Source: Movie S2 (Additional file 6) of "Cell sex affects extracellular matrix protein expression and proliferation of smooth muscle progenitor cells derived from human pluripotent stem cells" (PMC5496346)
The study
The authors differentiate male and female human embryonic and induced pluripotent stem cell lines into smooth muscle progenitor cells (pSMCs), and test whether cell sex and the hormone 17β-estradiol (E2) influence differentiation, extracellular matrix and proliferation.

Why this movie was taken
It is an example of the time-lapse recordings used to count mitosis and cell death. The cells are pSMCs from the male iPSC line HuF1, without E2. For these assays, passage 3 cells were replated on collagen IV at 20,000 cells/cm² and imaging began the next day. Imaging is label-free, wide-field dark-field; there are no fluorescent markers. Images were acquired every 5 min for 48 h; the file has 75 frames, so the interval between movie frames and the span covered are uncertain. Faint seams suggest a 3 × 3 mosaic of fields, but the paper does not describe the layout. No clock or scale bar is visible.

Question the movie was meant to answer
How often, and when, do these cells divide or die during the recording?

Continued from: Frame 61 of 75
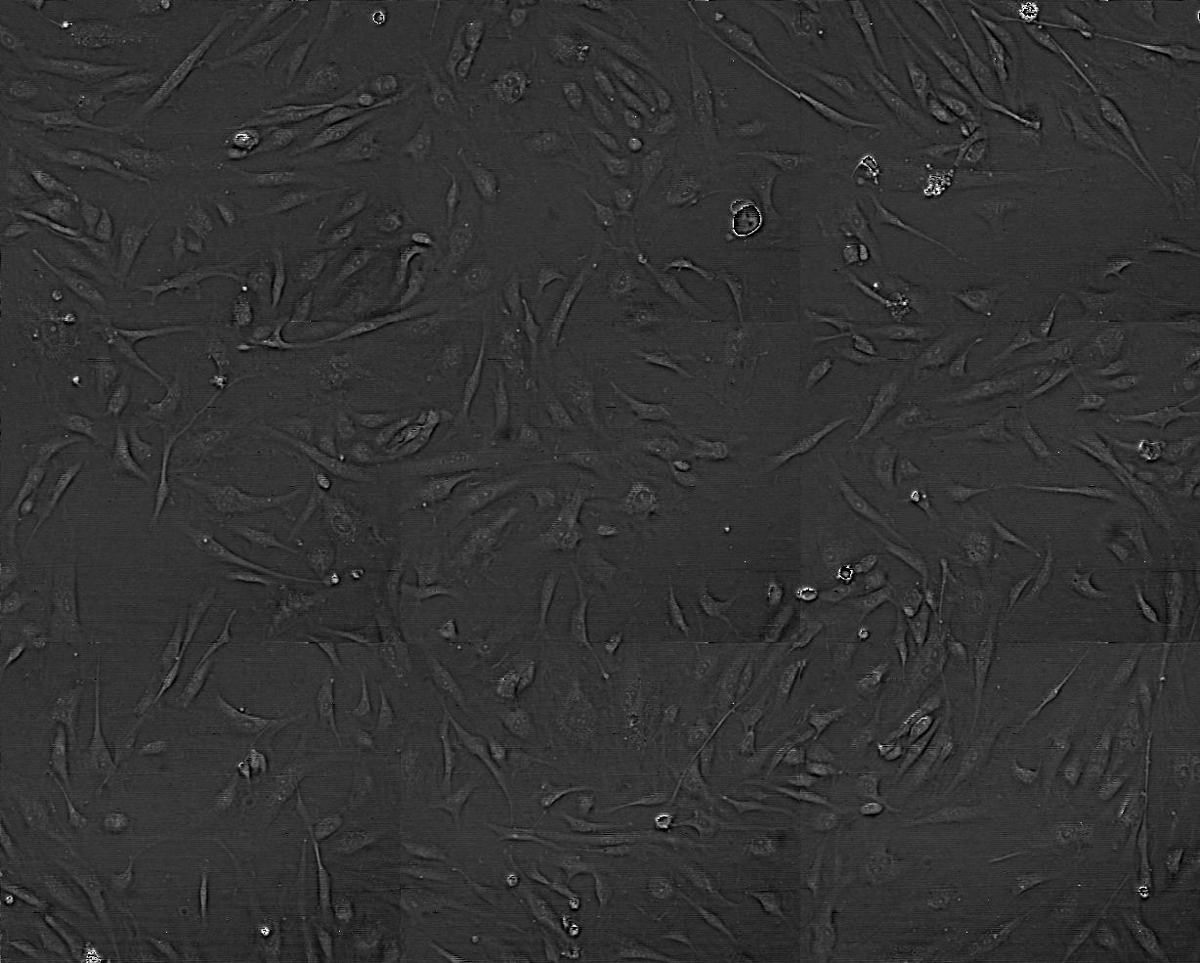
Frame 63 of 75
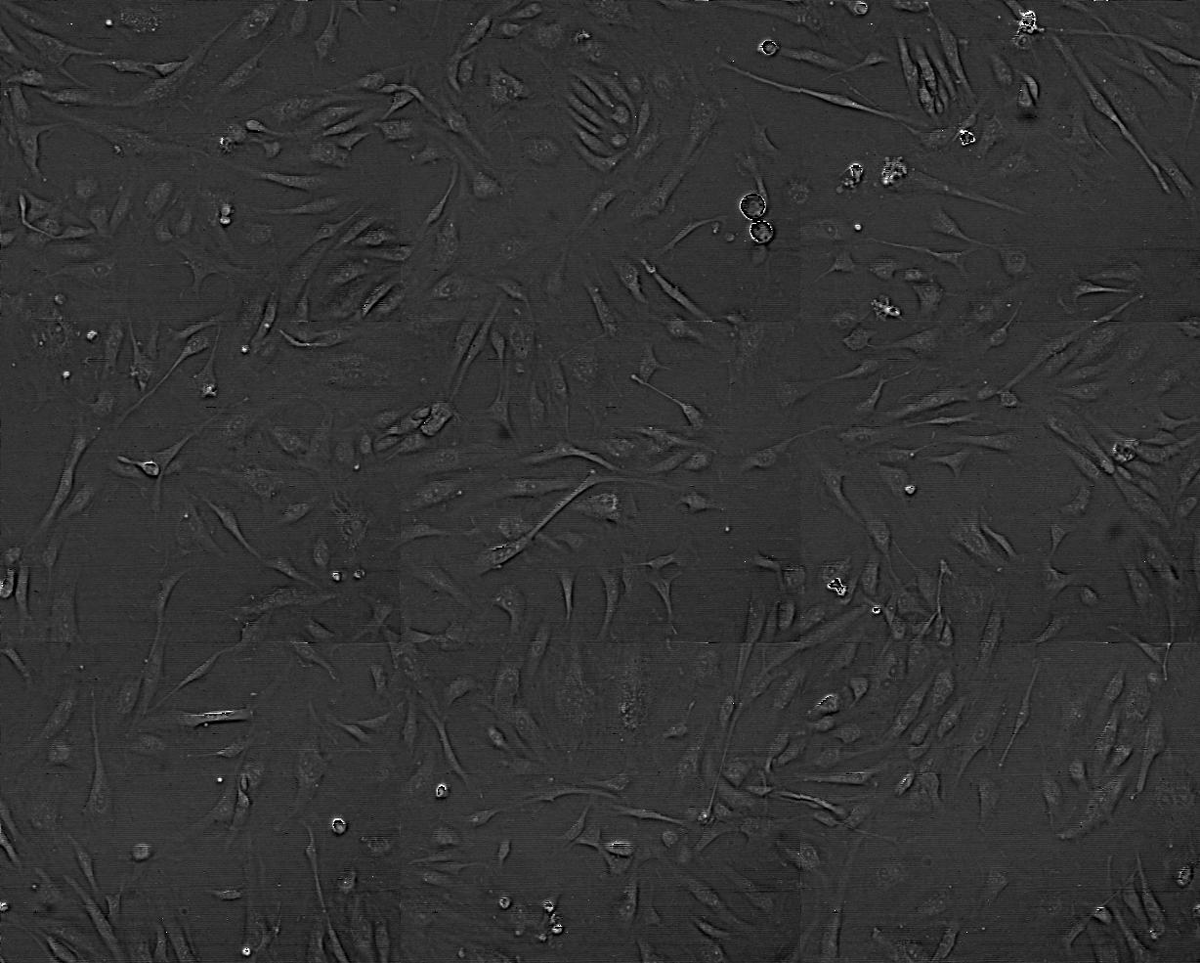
The large upper-middle cell now looks more like it is completing a delayed, unstable division. Within one frame its rounded body stretches into an unequal dumbbell with a long neck, and in the next it stands as two nearly equal, touching ring-edged spheres. Cortical tension sloshing between the poles, before a cleavage furrow stabilised, could produce this sequence. I favoured blebbing over cleavage last time; cleavage now seems likelier, although one oscillating, arrested cell remains possible until both halves separate or respread.

The probable sisters in the upper-right field give way to spread cells, strengthening that division. At the middle/right-middle border, the refractile oval is replaced by flat cells, favouring respreading, while its rough neighbour stays compact and becomes more irregular, favouring death.

In the upper-right field, the beaded fragments gather into a clump and another lumpy body persists for two frames, probably dying. The old right-middle remnant has lost its clear ring and is granular again among spread cells, so its rim was a passing state of dead material.

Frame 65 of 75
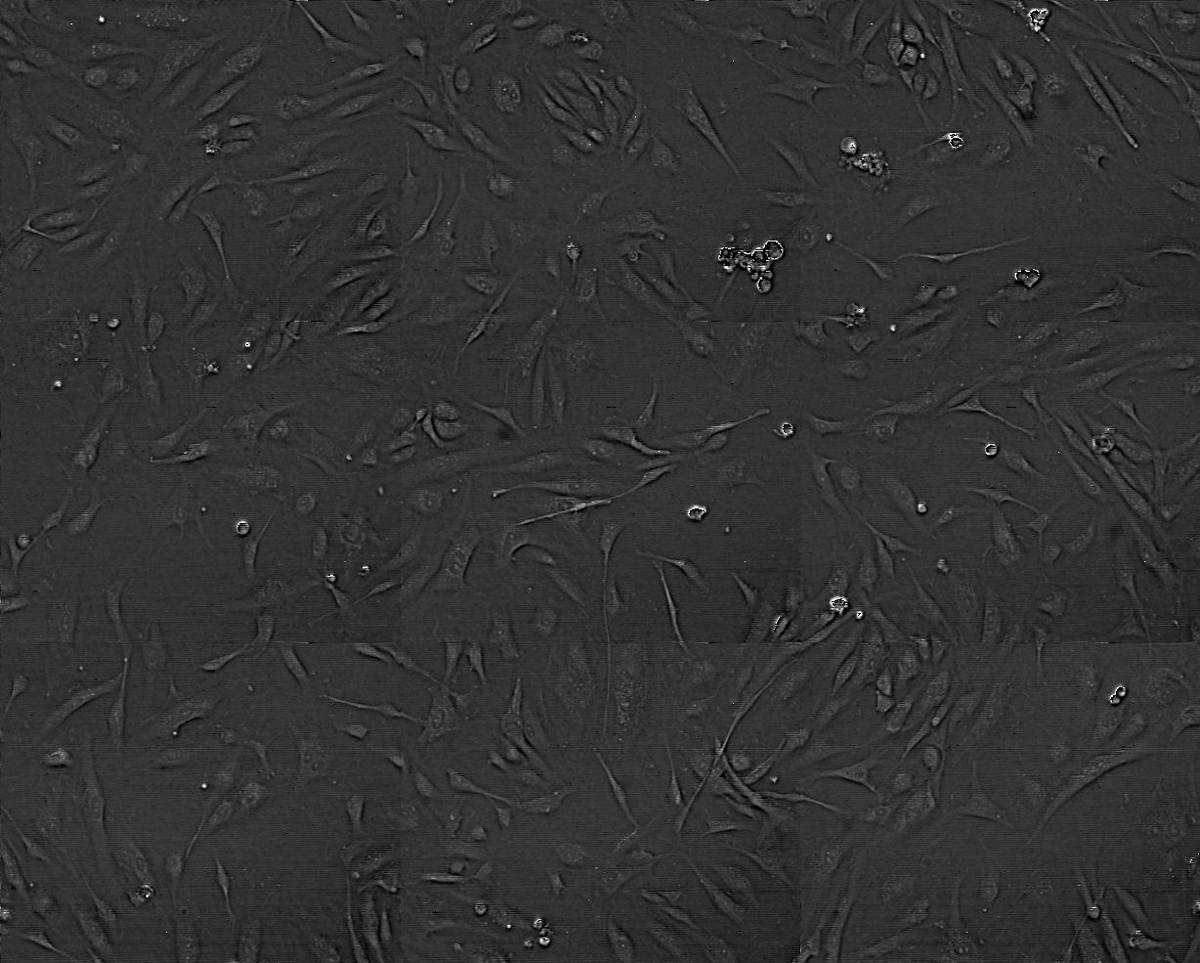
The large upper-middle cell probably dies after a long, failed mitosis. Its two touching spheres merge back into one big ring-edged body with a side bulge, which then breaks within one frame into a clump of unequal, vesicle-like lobes. Separated daughters would not normally rejoin, so the halves were either cytoplasm shifting through an unstable furrow, a cleavage that regressed before abscission, or very large blebs. The cell had been round for about nine frames, with a diameter roughly 1.7 times that of ordinary mitotic spheres here, so a polyploid cell is plausible. In drug-arrested cells, loss of the survival protein Mcl-1 may act as a timer for death in mitosis [PMC4868679], although non-cancer cells often slip out alive instead [PMC2834648]. Apoptosis is likely here, but unmarked.

Ordinary division continues nearby. In the lower-right field, an oval refractile cell becomes two small touching bodies, probably sisters, pending respreading. Two spheres in the lower-left and lower-middle fields flatten away within one frame, favouring mitosis.

The rough body at the bottom of the right-middle field stays rounded, strengthening death. A ring-edged body in the upper-right field turns lumpy over two frames, so its fate is open, as it is for fresh rounded cells in the middle and right-middle fields.

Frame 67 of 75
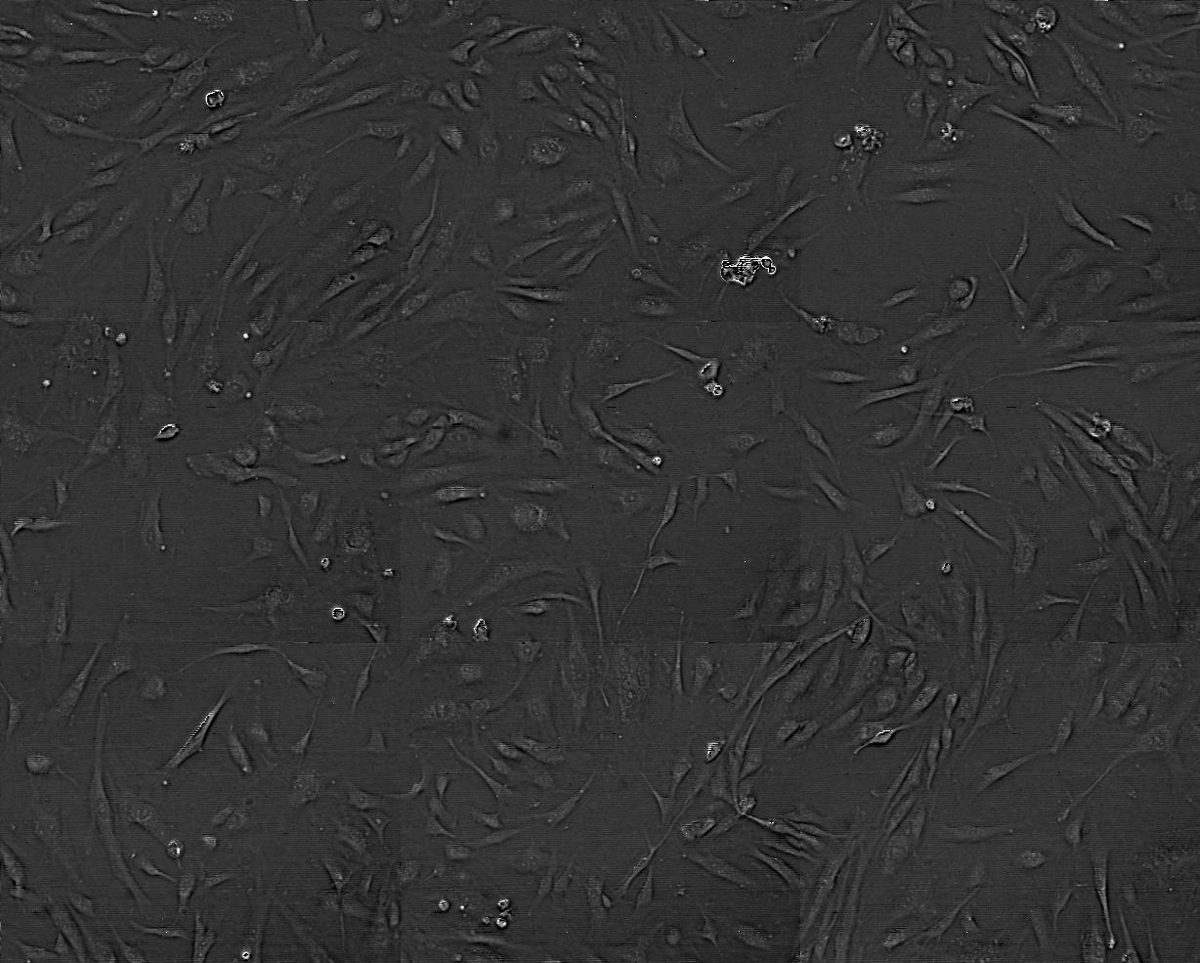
The progenitors complete another well-ordered division in the middle field: a ring-edged rounded body becomes two equal, touching spheres within one frame, and only spread cells remain there in the next. The lumpy ring-edged body in the upper-right field likewise divides into two touching lobes and is then gone, favouring division over the blebbing I left open. The refractile pair in the lower-right field also gives way to flat cells, strengthening that division. Three rounded cells appear together in the lower-right field for a single frame; such brief rounding favours mitosis, though I cannot trace their daughters.

The large upper-middle cell does the opposite. Its lobes draw into a compact, granular clump that persists without respreading, supporting death after failed mitosis, with late fragmentation or membrane breakdown probable.

The rough body at the bottom of the right-middle field disappears within one frame, so my reading of death there is less secure: it may have detached, or respread after slow mitosis. New rounded cells in the upper-left, left-middle and middle fields show that rounding continues late in the movie, and their fates are open.

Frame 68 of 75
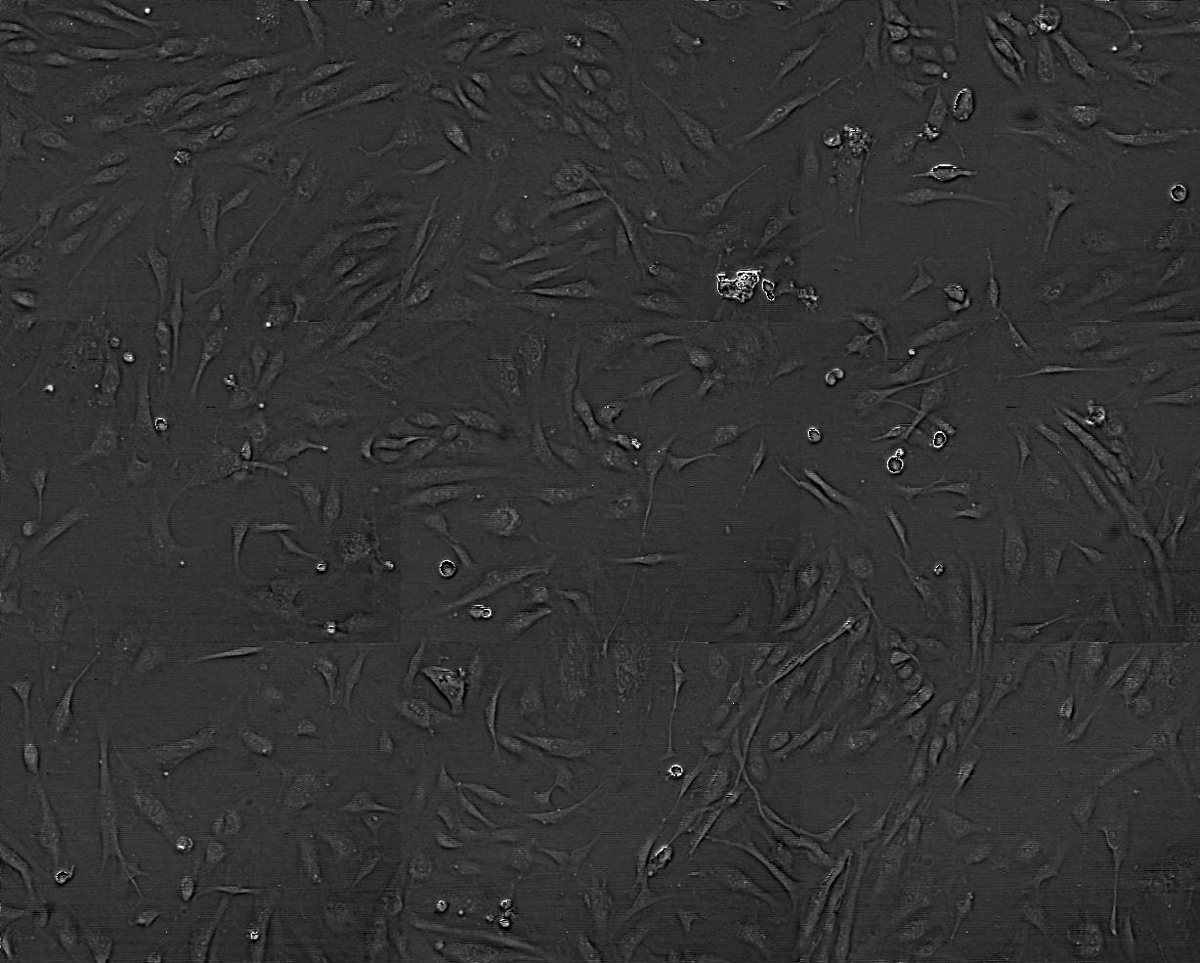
The progenitors show a burst of rounding in the right-middle field, where several cells leave the spread state within one interval. One spindle there gives way to a smooth body of two matched, touching lobes, probably sisters just past cytokinesis. Nearby, three ring-edged spheres are new, probably mitotic. One carries a small refractile body that could be a bleb or stuck debris. Their timing may be chance, or may reflect related cells sharing a cycle phase.

Some fates left open last time are clearer. In the middle field, a ring-edged cell is replaced by two small touching bodies, favouring division, and the rounded cell farther up that field gives way to flat cells. The left-middle sphere has largely lost its rounded form, and the upper-left sphere has vanished, both without traceable daughters.

The clump from the failed mitosis has shed a small ring-edged piece, supporting late fragmentation. Fresh rounded bodies in the upper-right field remain unassigned.

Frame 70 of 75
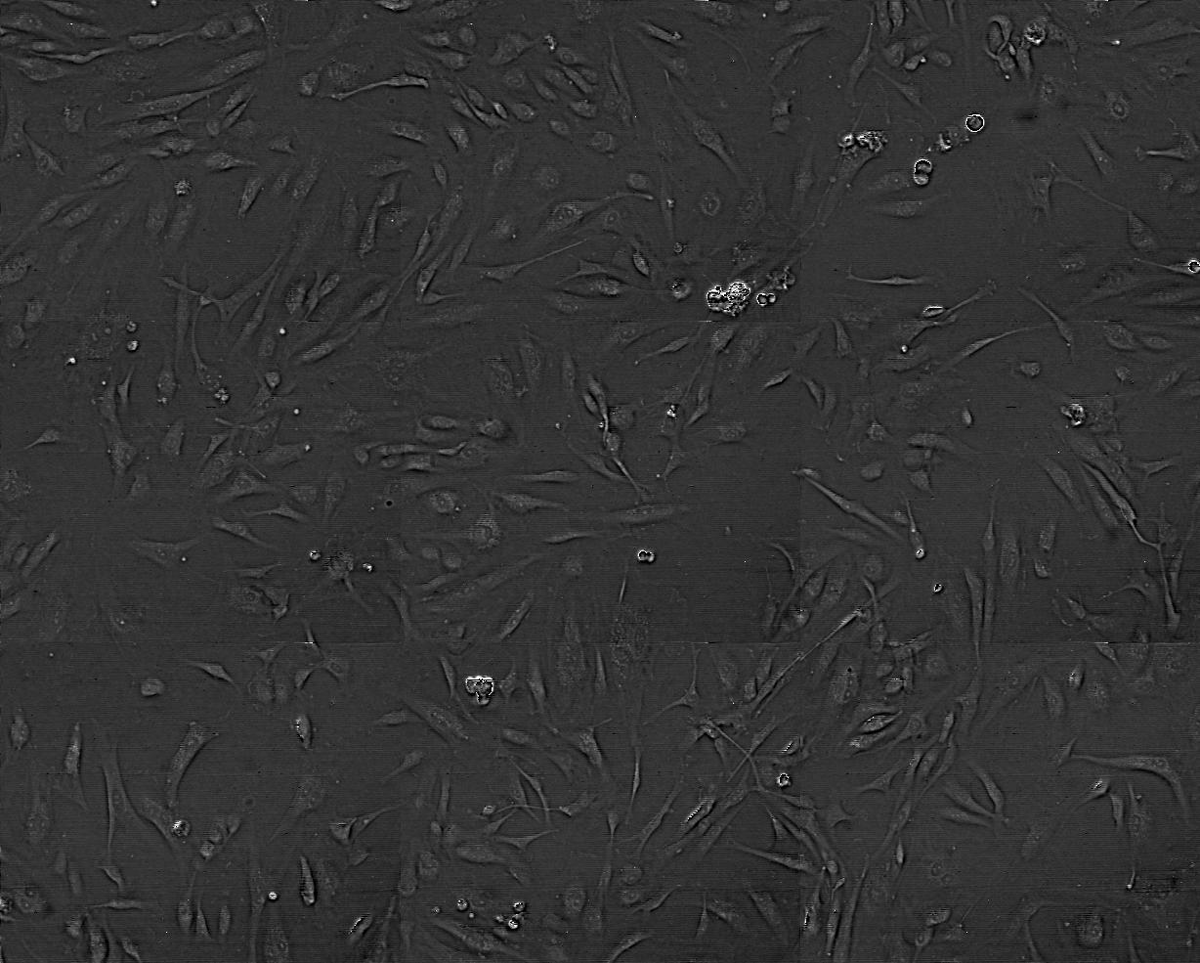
The progenitors resolve the right-middle burst quickly: the matched lobes and most of the spheres give way to spread cells within one frame. The last, a lumpy body, is gone by the next, so mitosis remains likeliest for the group, though I cannot trace the daughters.

The upper-right field shows a better-ordered division. A refractile spindle rounds into a smooth sphere, then becomes two touching lobes, as expected when cleavage follows mitotic rounding. Another sphere there gives way to two small flat cells, probably sisters. In the middle field, a matched pair now sits where a spindle lay one frame earlier, another probable division. The ring-edged body farther up the upper-right field stays round and undivided, its fate open.

At the top of the lower-middle field, a broad, angular cell contracts within one frame into a large, uneven ring-edged body, then breaks into several lobes. Vigorous apoptotic blebbing probably drives this, but multipolar cleavage is possible; respreading would argue against death. The clump from the failed mitosis persists without recovery.

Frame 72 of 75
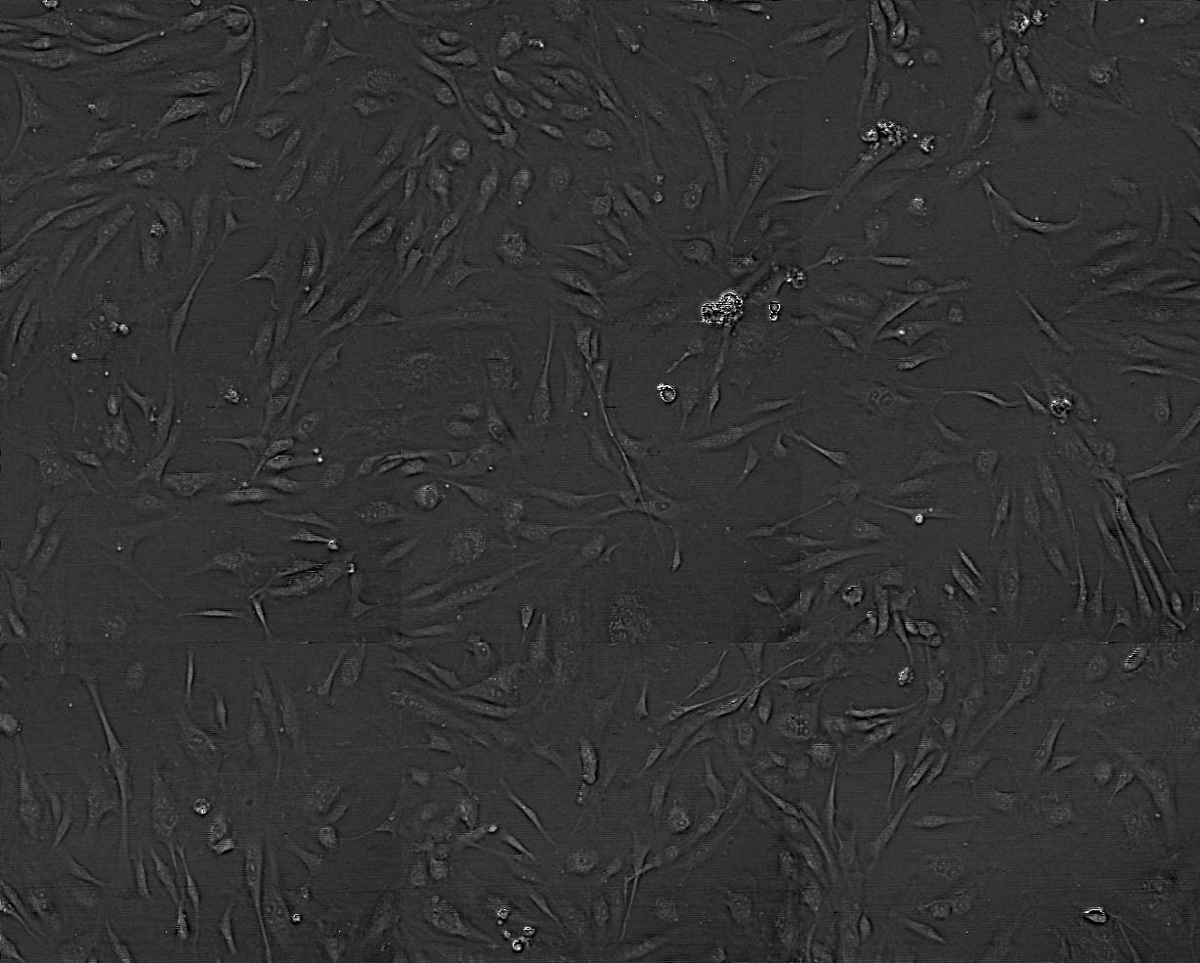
The large body at the top of the lower-middle field probably recovers instead of dying. Its lobes draw into a single scalloped body, which then gives way to spread cells within one frame. I favoured apoptotic blebbing; transient cortical instability or abnormal cleavage followed by respreading now fits better, although detachment is possible and I cannot count daughters.

The matched pairs in the middle and upper-right fields also give way to flat cells, strengthening both divisions, and the upper-right ring-edged body loses its rounded form, its fate untraceable. In the lower-left field, several cells round for just one frame, favouring mitosis.

New rounding continues. A broad, flat cell in the lower-right field becomes a compact refractile oval, and a ring-edged sphere in the middle field has formed beside a granular body that was already there, so a mitotic cell carrying debris is likely but early blebbing remains open. The clump from the failed mitosis still shows no recovery.

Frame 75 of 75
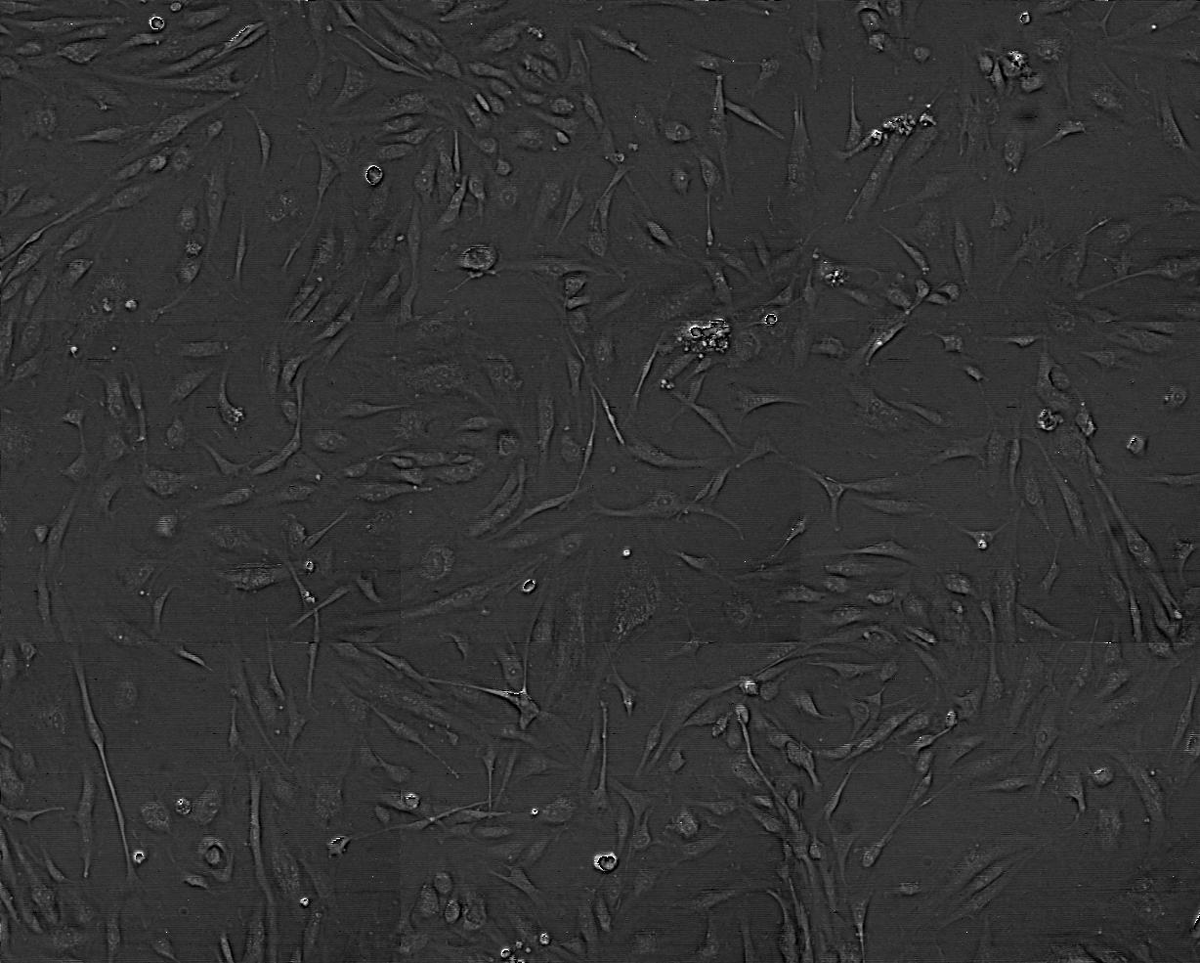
The progenitors are still entering mitosis as the movie ends, so the last rounded cells have no readable fate. In the middle field, the ring-edged sphere beside the granular body flattens within one frame, and elongated cells then flank the granules. This favours a dividing cell carrying debris over early blebbing, though I saw no cleavage. The lower-right oval also loses its refractility within one frame, probably mitosis without traceable daughters.

In the upper-middle field, a broad, granular cell thickens over several frames into a large, partly ringed body, slower than most mitotic rounding here; slow mitotic entry or contraction before death could explain it. New spheres, including ones in the upper-left and lower-middle fields, remain open.

The failed-mitosis clump is coarser and still unrecovered, and the long-lived right-middle body stays granular, supporting death. Division thus continues to the end alongside slower deaths, with bare substrate remaining. One untreated line cannot reveal sex or E2 effects.

